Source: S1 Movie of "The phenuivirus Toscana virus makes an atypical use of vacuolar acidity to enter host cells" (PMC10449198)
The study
The authors label Toscana virus, a sand fly-borne virus that infects humans, with fluorescent dyes and follow the early steps of infection in human neurons and cell lines.

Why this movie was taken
It is the live-cell companion to fixed-cell images of virus and an early endosome marker. The cells are human A549 epithelial cells; the caption says they stably express EGFP-Rab5a (green), a small GTPase that marks early endosomes. Virus particles carry the dye ATTO647N on their surface glycoproteins (magenta); green and magenta together look whitish. Virus was added at MOI 10 and stayed present during filming. Single panel, confocal, 37°C, one image every 15 s. The caption gives 25 min of imaging; this file has 45 frames, with a printed clock (read as min:s, apparently time after warming) running from 11:30 to 22:30. No scale bar is given; the field is a small 100 by 100 pixel crop.

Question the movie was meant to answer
Where are the virus signals relative to the Rab5a signals, and how does each behave over time?

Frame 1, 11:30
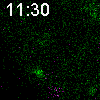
Toscana virus is an enveloped phlebovirus whose surface glycoproteins, Gn and Gc, bind the host cell and later fuse its envelope with a host membrane. Related phleboviruses are taken up by endocytosis and fuse in acidified endosomes. Rab5a governs the first station on that route: in its GTP-bound form it sits on early endosome membranes and recruits effectors that tether and fuse incoming vesicles, while GDP-bound Rab5a is held in the cytosol. As endosomes mature, Rab5 gives way to Rab7. The experiment asks whether virus enters Rab5a-positive endosomes, and whether the two then travel together or part. The dye reports glycoprotein location, not fusion or genome release.

At 11:30, EGFP-Rab5a is mostly a weak haze through the cytoplasm, thinning toward what is probably the cell edge at lower left. One compact, brighter patch near that edge is probably an early endosome or a small cluster, and fainter concentrations lie deeper in the field. The main virus signal, one or a few particles, forms a loose group close to this patch but clearly separate from it. It could be at the surface or in a vesicle carrying little Rab5a; one frame cannot tell. Isolated virus-channel pixels elsewhere are probably detector noise.

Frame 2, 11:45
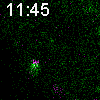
A second virus signal has now joined the Rab5a-positive endosome near the cell edge. It is brightest along the endosome's inner side, farther from the original virus group, with a few overlapping pixels running into the Rab5a patch. The original group is still in nearly the same place, so it is probably not the source. The newcomer more likely moved into the focal plane, either alone or already carried by this endosome.

The Rab5a patch, probably the same endosome, has shifted a short way from its 11:30 position, as expected for an endosome jostling or being moved by motors. Virus on one side and Rab5a on the other could mean a virus-carrying vesicle docking, or cargo at one end of a larger endosome. If the channels were recorded in turn, movement between exposures would also offset them. A particle on the plasma membrane above remains possible; continued joint movement would favour shared membrane.

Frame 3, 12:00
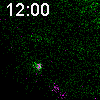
The virus and the Rab5a-positive endosome near the cell edge are still together after 15 s, and their signals now overlap more closely. The virus signal has moved from the endosome's inner rim into its brightest part, with whitish shared pixels and Rab5a on more than one side. This fits virus inside the endosome, since Rab5a coats the cytosolic face while the viral glycoproteins would face the lumen. A docked vesicle may have fused with the endosome, or an endosome already carrying virus may simply have turned or changed shape; the frames cannot separate these. Continued contact makes a chance crossing less likely, though a surface particle lying above is not excluded.

The original virus group now resolves into two foci, probably separate particles or clusters that were blurred together before, since the earlier signal already spanned both places. Neither has gained a Rab5a patch, so they may still be at the surface or in vesicles with little Rab5a.

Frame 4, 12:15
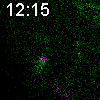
The virus and the Rab5a-positive endosome near the cell edge have moved inward together, but their signals now sit less squarely on each other. The virus has gone farther and lies at the inner, leading end, while Rab5a has become dimmer and more drawn out, trailing from the virus back toward the endosome's earlier position. That both moved the same way strengthens the case for a shared or tethered membrane and makes an unrelated surface particle less likely. A motor pulling on one end, probably dynein on microtubules, could stretch an endosome like this; movement during the scan, or between channel exposures, could produce the same smear. Separation from Rab5a is possible, but the Rab5a loss could equally be a change of focus, and one frame cannot establish it.

The close overlap at 12:00 was therefore not a settled arrangement. The two other virus foci have barely moved and still lack a Rab5a patch, so directed movement is so far confined to the virus associated with Rab5a.

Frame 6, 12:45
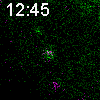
The virus and the Rab5a-positive endosome have stayed together and moved deeper into the cell, so the separation considered at 12:15 now looks unlikely. The Rab5a signal is again compact and the two overlap, with shared pixels and virus mainly across the inner half. The dim, stretched Rab5a was therefore temporary, probably a change in shape, focus or movement during the scan. Travel was uneven: a short sideways step, then a longer inward one. Such stop-and-go motion is typical of endosomes whose motors bind and release microtubules. Repeated joint movement favours virus inside or firmly attached to this endosome, presumably still early since Rab5a remains.

One other virus focus stays near the edge without a Rab5a patch. Its neighbour is no longer distinct and may have left focus, moved away or joined it. A second Rab5a patch, closer to the top of the cytoplasm seen here, has brightened without virus, so not every early endosome carries detectable particles.

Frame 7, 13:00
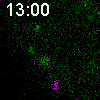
The virus and the Rab5a-positive endosome have reversed course together, stepping back toward the cell edge and undoing part of their inward run. Dynein and kinesin can act on the same endosome, so back-and-forth travel is common in early endosomes; a switch of motors is plausible here, though slack tethering or drift of the local cytoplasm could do the same. Sharing a reversal as well as an advance strengthens the case that virus is inside or firmly attached to this endosome. Both signals are now dimmer and broader, with virus spread across the Rab5a patch and past its outer side. That probably reflects focus or movement during the scan, and is not evidence of virus leaving or of Rab5a being shed.

The virus focus without Rab5a has stayed in place and become brighter and more compact, probably through better focus or convergence with its former neighbour. The upper Rab5a patch persists with only a couple of virus-channel pixels, no more than noise, and a faint virus-free patch has appeared between it and the virus-carrying endosome.

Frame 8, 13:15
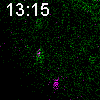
The virus and the Rab5a-positive endosome have moved together again, this time roughly parallel to the cell edge, toward where the faint virus-free patch lay. The virus signal is compact again, supporting the view that its spread at 13:00 was temporary. It sits toward the leading end, flanked by Rab5a that extends back behind it. This echoes 12:15 and fits an endosome pulled from one end, or virus held in one part of an elongated compartment; movement between channel exposures could add to the offset.

The faint patch is no longer distinct. It could have joined the virus-carrying endosome, since Rab5 effectors such as EEA1 tether early endosomes for fusion, but no contact was caught, and loss of focus explains it equally well. The upper Rab5a patch is dimmer and more diffuse, which also could be focus.

The virus focus without Rab5a remains in place near the edge, so sustained travel still belongs only to the Rab5a-associated virus.

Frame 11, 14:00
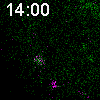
The virus-carrying endosome has largely paused, making only short steps back toward the cell edge, while virus and Rab5a rearranged within the pair. At 13:30 and 13:45 virus lay on the edge-facing side of the Rab5a patch, opposite its earlier leading position; by 14:00 the two signals intermingle again and virus is spread out. An offset held with little travel is hard to blame on motion between exposures, so it probably reflects an endosome turning, or virus shifting within it or in a tethered vesicle. The virus is therefore not fixed at a leading end, as the 13:15 note considered. Rab5a was brightest at 13:30, fell by about a quarter by 13:45 and then held, while the virus signal rose. A focus change alone does not easily explain opposite trends; the Rab5a dip is of a size this endosome has already recovered from, so it does not indicate maturation.

The upper Rab5a patch has been gone since 13:30, probably out of focus or dispersed. A diffuse virus signal without a clear Rab5a patch, seen earlier only at the limit of view, came in beyond the stationary focus at 13:30 and has weakened since. The stationary focus still lacks Rab5a.

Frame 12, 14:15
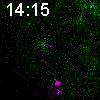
The virus-carrying endosome has ended its pause with one of its longer steps, heading obliquely deeper into the cell and away from the virus foci near the edge. No paired signal remains at its old site, so this is very probably the same endosome, and active transport along microtubules is more likely than jostling. Virus and Rab5a made the step together, which again supports shared or tethered membrane. Both are diffuse, with virus mainly on the deeper side of a weak Rab5a patch; defocus probably explains the spread, so it is not evidence of virus being released.

The focus without Rab5a now appears as two, a bright one with a weaker neighbour on its outer side. If this is the earlier neighbour, lasting merger becomes less likely and loss of focus more so, though a newly arrived particle is possible. Neither has gained Rab5a. Deep in the cytoplasm, a Rab5a patch has brightened without clear virus.

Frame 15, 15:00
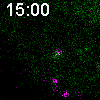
The virus-carrying endosome has met a virus-free Rab5a patch and travelled on with it, or past it, mostly parallel to the cell edge. It scarcely moved until 14:30, when virus became compact within Rab5a, confirming that the spread at 14:15 was temporary. A small Rab5a patch then lay just ahead; by 14:45 the endosome had reached it, with Rab5a extending from the virus into it. At 15:00 only one paired structure remains, farther along in the same direction and no deeper, with virus over Rab5a about as strong as before the contact. Homotypic fusion, which Rab5 effectors promote, is possible, but the pair carries no more Rab5a afterwards, so a transient tether or a passing endosome that left focus is at least as likely.

Near the cell edge, the inner virus focus has stayed put, while the outer one appears to have moved away sideways by 14:45, without Rab5a. If it is the same particle, displacement is no longer exclusive to Rab5a-associated virus; it may be diffusing on the surface or riding a Rab5a-poor vesicle. Weak virus signal left between them makes its identity uncertain.

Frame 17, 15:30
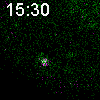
The virus-carrying endosome has probably reversed again, heading back toward the cell edge with its virus, but its identity is less secure than before. At 15:15 it was faint and spread out near its 15:00 site, with Rab5a at its weakest so far. By 15:30 the only paired structure lies closer to the edge, with bright, compact Rab5a and virus overlapping it and extending past its edge-facing side. If it is the same endosome, strong Rab5a shows that the earlier weakness was not Rab5a loss through maturation.

The long-stationary virus focus held its place at 15:15, then vanished within 15 s; the outer focus had already faded or moved toward the field boundary. Bleaching would rarely be so abrupt. In the same interval the virus signal on the pair roughly doubled, and Rab5a rose several-fold. A focal shift could do all of this if the focus and the endosome lie at different heights. Alternatively, the stationary virus joined a Rab5a-positive endosome and contributes to the pair now seen, which would explain the extra virus; it needs a longer jump than the endosome's own, and no intermediate was caught.

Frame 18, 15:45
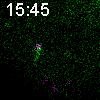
The virus-carrying endosome has resumed fast travel, making a long step mostly parallel to the cell edge and somewhat inward, with virus at its front and Rab5a strung out behind. No pair remains at the 15:30 site, so this is very probably the same endosome. Virus overlaps only the front of the Rab5a signal, whose brightest part meets it before narrowing into a curved, virus-free tail. The tail ends to one side of the former site, so it is not simply a straight track of the step. It could be a membrane tubule, which early endosomes commonly form, an endosome stretched by motors as suggested at 12:15, or a second endosome being towed; scan-time movement could exaggerate it.

The virus signal on the endosome has dropped by about a third from its 15:30 peak, and weak, scattered virus signal is back near the edge without clear Rab5a. Both lean toward focus changes at 15:30, without excluding capture of the vanished focus, because the edge signal is only about a third as bright as that focus was and may be other particles.

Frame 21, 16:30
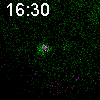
The virus-carrying endosome has ended its fast run and made short back-and-forth steps, while its virus signal briefly divided in two. By 16:00 the Rab5a tail had drawn back into a broad patch, so it was temporary, fitting stretching or a short-lived tubule better than a lasting extension. At 16:15 one virus focus sat on Rab5a at the inner end, and a second lay toward the cell edge, mostly outside Rab5a. By 16:30 only one virus signal remained, near the middle of a broad Rab5a patch.

The endosome may carry more than one particle, with its membrane pulled apart and then recoiling, or a second virus-carrying vesicle may have touched and fused. The second virus could also have left focus, and an endosome moving during the scan could be recorded twice, so neither fission nor fusion is established. Rab5a still surrounds the remaining virus, giving no sign of maturation. Virus near the edge remains scattered, without Rab5a.

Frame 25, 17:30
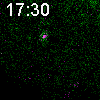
The virus-carrying endosome is moving deeper into the cell again, with virus leading and Rab5a catching up. At 16:45 both signals were spread out, virus scattered over Rab5a. By 17:00 virus lay at the inner end, and at 17:15 it had gone farther, overlapping some Rab5a while another portion stayed near the old site. A longer step by 17:30 left one pair: bright, compact virus centred within compact Rab5a, with the trailing portion no longer distinct.

This could be an endosome stretched by motors and recoiling, since Rab5a at 17:30 is at least as strong as during the previous half minute and sits squarely with the virus. Rab5a is nevertheless about a third lower than at 16:30; the drop came by 17:00. Fission that left some Rab5a-rich membrane behind, partial Rab5a release or a change in focus could each account for it, and deeper dimming at 15:15 was followed by full recovery, so it is not yet maturation.

The cytoplasmic haze has spread outward since 16:45, suggesting that the cell margin advanced, though a focus change could contribute. Virus near the edge remains loose and lacks Rab5a.

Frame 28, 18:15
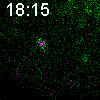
The virus-carrying endosome lingered, then stepped back toward the cell edge with its virus. Until 18:00 it only jostled from side to side, with virus on the deeper side and Rab5a mainly facing the edge. By 18:15 both had shifted together, virus lying centrally in an elongated Rab5a patch that extends beyond it at both ends. The pause and reversal again fit changing motor engagement or tethering.

Rab5a on this endosome has stayed about as strong as at 17:30, so the lower level reached by 17:00 is being held. Whatever membrane or Rab5a went then, loss has not continued, and the later spread at 18:15 looks like a change of shape. Virus is therefore still associated with an early, Rab5a-positive compartment.

A virus-free Rab5a patch has appeared at a similar depth elsewhere in the cytoplasm, probably by entering focus. Loose virus signals near the edge still lack Rab5a; one has largely held its place, while the others are too scattered to track.

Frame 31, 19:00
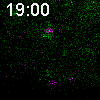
The virus-carrying endosome has broken its pause with a long run deeper into the cell. Until 18:45 it only jostled, with virus and Rab5a intermingled and virus briefly spread across the patch. Within the next 15 s the pair moved well inward, virus at the front and Rab5a broad behind it toward the edge. Virus also led on earlier inward runs such as 12:15 and 15:45, which fits dynein pulling from the virus-holding end, but it did not lead on the runs toward the edge at 13:00 and 18:15. The endosome may instead keep virus mostly on its inner side, and a small channel offset could add to this. Rab5a persists, so the compartment still looks early.

Near the edge, a virus focus without clear Rab5a brightened and moved inward from 18:30, while the Rab5a haze marking the cytoplasm drew back. The virus may be surface-bound and carried by edge retraction or actin retrograde flow; uptake into a Rab5a-poor vesicle is also possible, and a focal shift could mimic the retreat. A neighbouring focus moved only about a third as far, so the whole margin was not simply displaced. The deep virus-free Rab5a patch has faded, probably out of focus.

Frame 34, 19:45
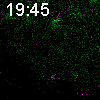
The virus-carrying endosome has made two long steps in different directions, first parallel to the cell edge and then deep into the cell, with virus and Rab5a travelling together both times. It barely moved until 19:15, when virus compacted and shared pixels with Rab5a. The sideways step came by 19:30 and the inward one by 19:45, when virus lay on the deeper side of a broad Rab5a patch. Such a turn fits an endosome switching microtubules or motors, although the path between frames was not seen. Virus is weaker and more spread out now, probably through focus, while Rab5a stays strong, so this compartment still looks early.

The Rab5a haze has continued to recede from the edge, favouring real retraction over a brief focal shift. The virus focus there crept inward. Its neighbour now has a faint Rab5a concentration beside it, a possible first contact with an early endosome, but too weak to establish entry. Virus signals beyond the haze may lie on thin margin or the substrate.

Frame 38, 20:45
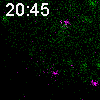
The virus-carrying endosome has paused in the deeper cytoplasm and is losing Rab5a signal while its virus signal holds. It made short steps inward and outward while creeping parallel to the cell edge. Virus and Rab5a overlapped closely at 20:15, then by 20:30 virus lay on the deeper side of a weaker, drawn-out Rab5a signal. At 20:45 virus is bright and compact, with a small separate piece beside it, over faint Rab5a. Rab5a had been steady from 17:30 to 19:45; it is now less than half that level. Bright virus makes defocus a weaker explanation, and the undimmed cytoplasmic haze argues against bleaching. Rab5a may be leaving as the endosome matures, or Rab5a-rich membrane may be dividing off; earlier dips such as 15:15 reversed, so one low frame does not decide.

Near the edge, the long-followed virus focus crept inward, and its neighbour did too, without a lasting Rab5a patch, which weakens the first contact suggested at 19:45. Another virus signal moved along the margin, was missing at 20:30, and is probably the bright focus now seen nearer the cytoplasm, still without Rab5a. Surface diffusion or carriage on retracting membrane could explain such movement, so displacement alone does not indicate entry into early endosomes.

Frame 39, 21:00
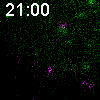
The virus-carrying endosome has made a short step back toward the cell edge, and its Rab5a signal has partly recovered. Part of the dimming at 20:45 was therefore temporary, but Rab5a remains below its steady level of 17:30 to 19:45. Virus overlaps the deeper part of a diffuse Rab5a patch that extends toward the edge. The small separate virus piece is no longer distinct; it may have rejoined the main signal or left focus, so it is not evidence that the membrane divided. Virus is now dimmer while Rab5a has gained, so focus alone does not easily explain both; turning or recoil of a stretched endosome is plausible. The compartment still carries Rab5a and may be an early endosome beginning to mature, but one rebound cannot show the trend.

Near the margin, two virus foci shifted mainly along the edge without gaining a clear Rab5a patch. The brighter one loosened into two weaker clumps, perhaps neighbouring particles separating, or one signal blurred by movement or defocus. Nearby virus-free Rab5a did not shift the same way, so whole-field drift is unlikely; surface movement or carriage in Rab5a-poor vesicles remains possible.

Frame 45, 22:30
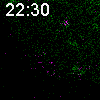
The long-followed virus has lost most of the Rab5a around it while staying nearly in place in the deeper cytoplasm. Rab5a fell again by 21:15, was down to about a third of its 17:30 to 19:15 level by 21:30, and has stayed there for the last minute, little above the fluctuations of the haze. A few shared pixels remained at 21:30 and 21:45; after a short inward step by 22:00, compact virus carried only traces of Rab5a on its edge-facing side. Virus stayed about as bright until 22:15, and the haze did not fade, so neither defocus nor bleaching alone explains the loss. Early maturation, with Rab5 giving way to Rab7 (PMC7239660), is now the favoured reading, but without a Rab7 signal, fission of Rab5a-rich membrane remains possible, and virus itself dims at the end. A virus-free Rab5a endosome moved about nearby without visibly joining it.

Near the margin, a virus signal appeared beside a Rab5a patch at 22:00, overlapped it at 22:15, and is now scattered over and around it. This is the best candidate yet for marginal virus meeting an early endosome, though its source was not seen and chance overlap remains possible. A bright virus focus appeared farther along the margin at 21:30 for one frame only, as a mobile surface or free particle might. The other edge virus moved inward, then scattered, still without lasting Rab5a.

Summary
Toscana virus depends on its glycoproteins for binding and fusion, and the related Uukuniemi virus is endocytosed and fuses at low pH in late endosomes (PMC4813561). Rab5a on early endosomes recruits the machinery that tethers and fuses incoming vesicles, and later yields to Rab7. At 11:30 a Rab5a patch near the cell edge had no clear virus; from 11:45 virus accompanied it, although entry itself was not seen. Virus and Rab5a then travelled together in pauses, reversals and runs, as expected if motors and tethers engage intermittently. They moved inward by 12:45, back at 13:00, far inward at 14:15, touched a virus-free Rab5a patch at 14:45 without lasting Rab5a gain, and ran deep into the cell between 18:45 and 19:45. Identity is less certain across 15:15–15:30, when a stationary virus focus vanished as the pair brightened. Rab5a on the pair fluctuated early, settled at a lower level by 17:00, held until 19:45, then declined from about 20:00 to roughly a third by 21:30 and stayed low, apart from a partial rebound at 21:00. The virus signal did not fall with it. Other virus stayed near the margin, mostly without Rab5a. The cytoplasmic haze receded, advanced between about 16:45 and 17:45, then receded steadily from about 18:30, suggesting a mobile cell edge.

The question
The movie answers this partly. One virus signal stayed with Rab5a for about nine minutes (11:45–21:00, allowing for the uncertain identity at 15:15–15:30), overlapping or lying beside it, and the two moved together through inward runs and reversals (12:45, 13:00, 14:15, 18:15, 19:45). This strongly supports virus inside, or firmly attached to, an early endosome. Virus then kept its signal while Rab5a sank almost to the level of the haze (21:30–22:15), as expected if the endosome matured. The haze stayed constant, which argues against bleaching. In the companion movie of other cells, virus moves with Rab7a-positive vacuoles from 24:00, soon after this loss; that fits the sequence but does not follow the same virus. Other virus near the margin mostly lacked Rab5a, with one possible late encounter at 22:15–22:30, and many Rab5a patches lacked virus. The movie does not show uptake, fusion or genome release, and one confocal plane cannot prove that virus is in the lumen.

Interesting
1. Virus led Rab5a on large steps directed inward (12:15, 14:15, 15:45, 19:00) but not on those toward the edge (13:00, 15:30, 18:15). Dynein may pull from the virus-holding part, or virus may simply sit mostly on the inner side of the endosome, whichever way it travels. Confidence is low, because a small channel offset may contribute. Simultaneous two-channel imaging with registration beads, and dynein inhibition, would test this.

2. Rab5a around the virus fluctuated, then declined over about one and a half minutes while virus stayed bright. Rab conversion is the favoured cause, with membrane fission or tilting of the endosome as alternatives. Confidence is moderate to high for the decline, low to moderate for the cause. Fast volumetric imaging of Rab5a and Rab7a together, with a membrane or lumen marker, would decide.

3. Marginal virus crept inward as the cytoplasmic haze receded (18:30–20:45). Surface virus may ride retracting membrane or actin flow before uptake; neighbouring foci moved by different amounts, so it was not whole-margin displacement. Confidence is low to moderate. Membrane and actin markers, actin inhibition and an impermeant quencher for exposed virus dye would test this.

